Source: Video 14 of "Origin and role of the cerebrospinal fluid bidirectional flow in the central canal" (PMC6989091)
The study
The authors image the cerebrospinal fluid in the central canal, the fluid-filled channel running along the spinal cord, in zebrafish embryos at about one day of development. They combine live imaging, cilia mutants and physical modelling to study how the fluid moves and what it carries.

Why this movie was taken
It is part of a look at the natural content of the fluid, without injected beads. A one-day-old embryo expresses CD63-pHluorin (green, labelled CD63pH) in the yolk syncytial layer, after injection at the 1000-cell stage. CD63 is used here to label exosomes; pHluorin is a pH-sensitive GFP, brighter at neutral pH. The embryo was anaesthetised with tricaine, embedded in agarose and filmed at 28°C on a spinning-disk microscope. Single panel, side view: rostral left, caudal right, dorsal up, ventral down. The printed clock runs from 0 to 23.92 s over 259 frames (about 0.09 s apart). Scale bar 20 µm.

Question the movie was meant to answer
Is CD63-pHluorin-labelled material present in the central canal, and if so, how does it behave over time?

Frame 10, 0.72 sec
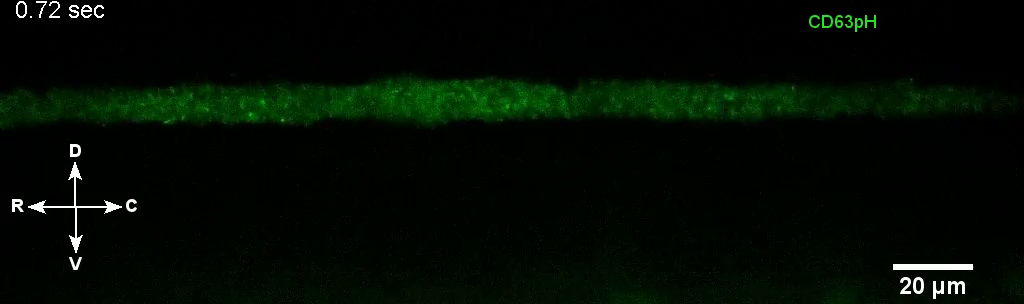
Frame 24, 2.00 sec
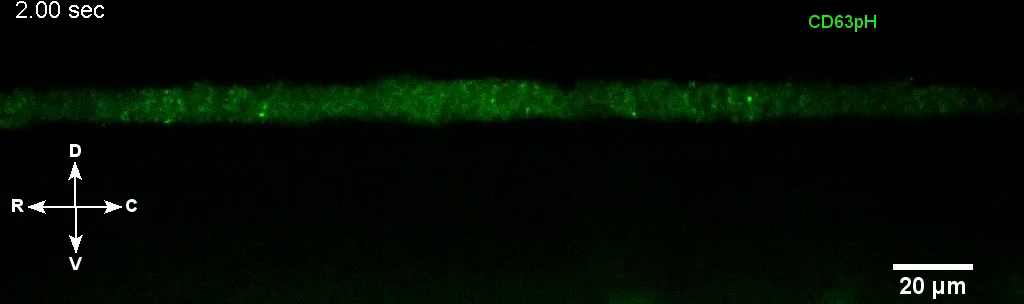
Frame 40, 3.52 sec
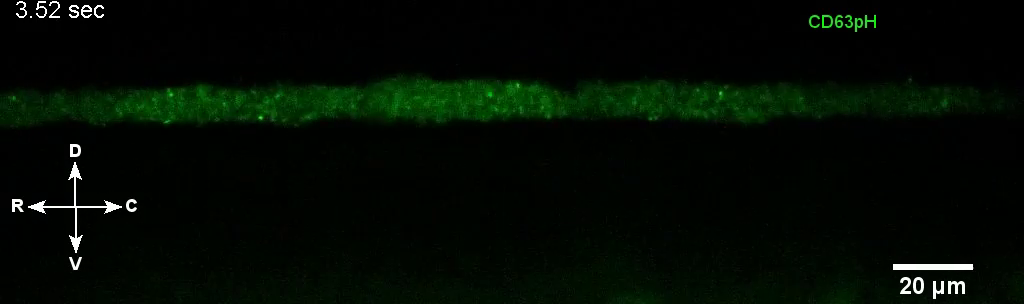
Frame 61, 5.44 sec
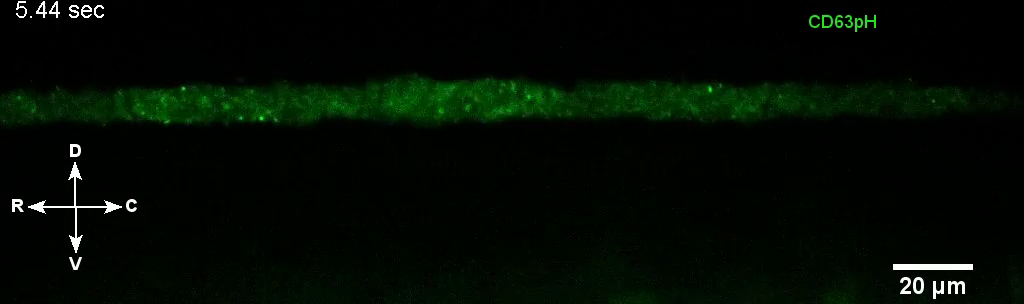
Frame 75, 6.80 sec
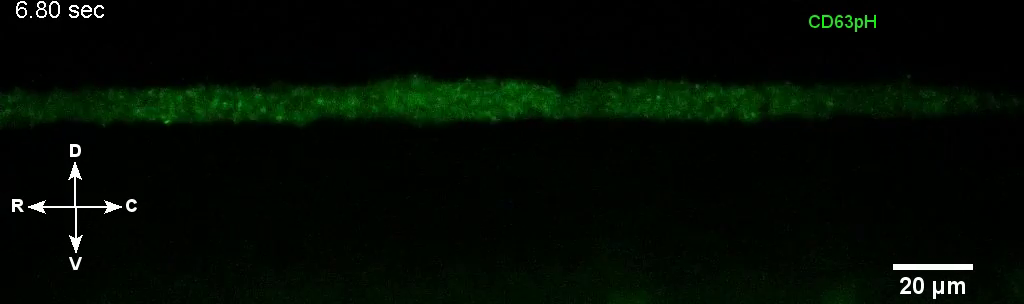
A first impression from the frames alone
A CD63-pHluorin particle sinks to the ventral lining along a fixed dorsoventral line, sometimes with a second particle stacked above it. Frames: from about 1.2 to 4.0 s the compact bright punctum moves roughly 2.5 µm ventrally, while its position along the canal varies by only about 0.5 µm. It keeps that axial position until about 6 s. A fainter punctum lies about 2-3 µm dorsal to it near 1.9-2.0 s, and again at nearly the same axial position at 4.0-4.6 s. Knowledge: a free vesicle should diffuse equally in both directions, and flow should move it along the canal; ventral cilia project into this lumen. Inference: the particle may be guided by a structure standing up from the floor plate, perhaps a non-beating cilium or a matrix strand, and carried at about 1 µm/s toward its base. That would be a possible capture route for vesicles, which the notes treated only as lingering. A vigorously beating cilium fits poorly because the punctum stays compact.

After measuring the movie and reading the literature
One vesicle held briefly near spinal canal floor
In one fish embryo, a single glowing particle in the spinal canal stayed at almost the same place along the canal for about five seconds while it wandered up and down near the floor, and then left; what held it was not seen.

First, the limits. This is 1 particle among 11 long mobile tracks in one movie. No structure is labelled, so what held it is untested, and a strict search in the bead movies found no repeat above chance: 0 of 423 windows in wild type and 3 of 2173 in cilia mutants. The same search finds 1 of 38 windows here, which chance alone would give 15-26% of the time.

What is seen is solid. Fitted in every frame from 10 to 71, the bright CD63 punctum drops into the ventral half at about 10 µm/s and then keeps its place along the canal for 5.3 s, with an axial spread of 0.28 µm, while ranging 2.7 µm dorsoventrally. A fixed punctum nearby jitters by 0.10 µm, so this is not drift. Axial displacement stops growing after two frames; dorsoventral displacement keeps growing. Testing all windows, both axes and all 11 tracks against free walks, it is the most axially confined, with a family-wide P of 0.0075-0.02.

The first reader's reading goes further than this. The descent could be random: P = 0.09. The particle rises again, jumps 1.1 µm dorsally, descends once more and leaves rostrally at about 6.3 s, so nothing was delivered to the lining. The "stacked" particle is a passing neighbour off the line.

Two causes remain close. A temporary tether at the ciliated floor (about 0.45) explains a flat axial plateau with abrupt start and end; ventral cilia have a mean beating height of 2.7 µm, a match but not evidence of contact. A flow pocket (about 0.35) gains from a new measurement: ventral particles just rostral of the site move caudally at 1.84 ± 0.55 µm/s, and just caudal of it hardly move (0.03 ± 0.45), as if flow slowed into this spot. The authors model such recirculation. During the hold only 3 neighbour tracks exist at the site, too few to decide. Chance in slow fluid takes about 0.15.

The source passages use this movie to show that CD63 material is present and moves both ways; Fig 8, which shows the vesicles, has no tracks. Static vesicles near a zebrafish lumen wall are known. What is left as new is one brief, reversible, axial hold in the central canal. Imaging vesicles and cilia in two colours above 50 frames per second would separate tether from flow.

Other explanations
(1) Flow pocket between unequal ventral cilia: about 0.35. For: pooled over the movie, ventral steps just rostral of the site run caudally at 1.84 ± 0.55 µm/s and just caudal of it at 0.03 ± 0.45 µm/s, so flow slows into the site; the paper models and sees recirculation; others drop through this column, e.g. frames 118-131; a neighbour lingers at x=271-275. Against: no orbit, flat axial MSD; after the hold, mean ventral flow at the site is 1.96 ± 0.92 µm/s caudal. During the hold it is -0.46 ± 1.34 from 3 tracks: undecided.
(2) Chance in slow fluid: about 0.15. For: strict test alone P = 0.15-0.26; another track (x=220, frames 81-124) is nearly as confined axially, 0.14 against 0.12. Against: family-wide P = 0.0075-0.02.
(3) Different particles joined: about 0.05. Against: gap-free fit, steady amplitude. An identity swap at frame 56 is possible but cannot affect the first 43 frames of the hold.
(4) Drift, focus, codec: against, fixed punctum SD 0.10 µm and steady spot width.
(5) Aliased beating: the 1.68 Hz axial jitter (P = 0.01) lies next to the 1.79 Hz frame-drop cycle, so it is unusable either way.

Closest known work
Nearest, passages read: PMC8384253. Same: zebrafish extracellular vesicles seen static by the wall of a fluid space, thought to be matrix-associated. Differs: pericardium, no release, no axial-only confinement. Left as new: one CD63 particle in the central canal confined axially for about 5 s and then gone.
PMC6143598, passages read: endogenous particles and beads in this canal, bidirectional, with local vortices; no tethering in those passages, and its vortices support the flow rival.
PMC3679542, passages read: beads bind, diffuse and run along Chlamydomonas flagella; a precedent for sliding on a cilium, another organism.
PMC6089837 and PMC10617989, passages read: Reissner material, floor-plate cilia, and fiber-cilia contact; no vesicle capture in those passages.
Verweij 2019 is cited but was not found or read; any vesicle arrest in it is from memory, a lead only.

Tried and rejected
Directed descent: P = 0.09, dorsoventral confinement statistic ordinary, P = 0.23-0.40. Stacked second particle on a shared line: a passing neighbour. Aliased beating: confounded by the frame-drop cycle. Loose SD-ratio search: hits in all movies (main 6 of 29, Video 1 4 of 104, mutants 7, 20 and 22 of 216, 228 and 232), so not specific. Strict search: no repeat, and not significant alone. My earlier rough correction (26 tracks x 2 axes, about 0.03) is replaced by the simulated family-wide P of 0.0075-0.02. Permanent sticky site: column not held again.

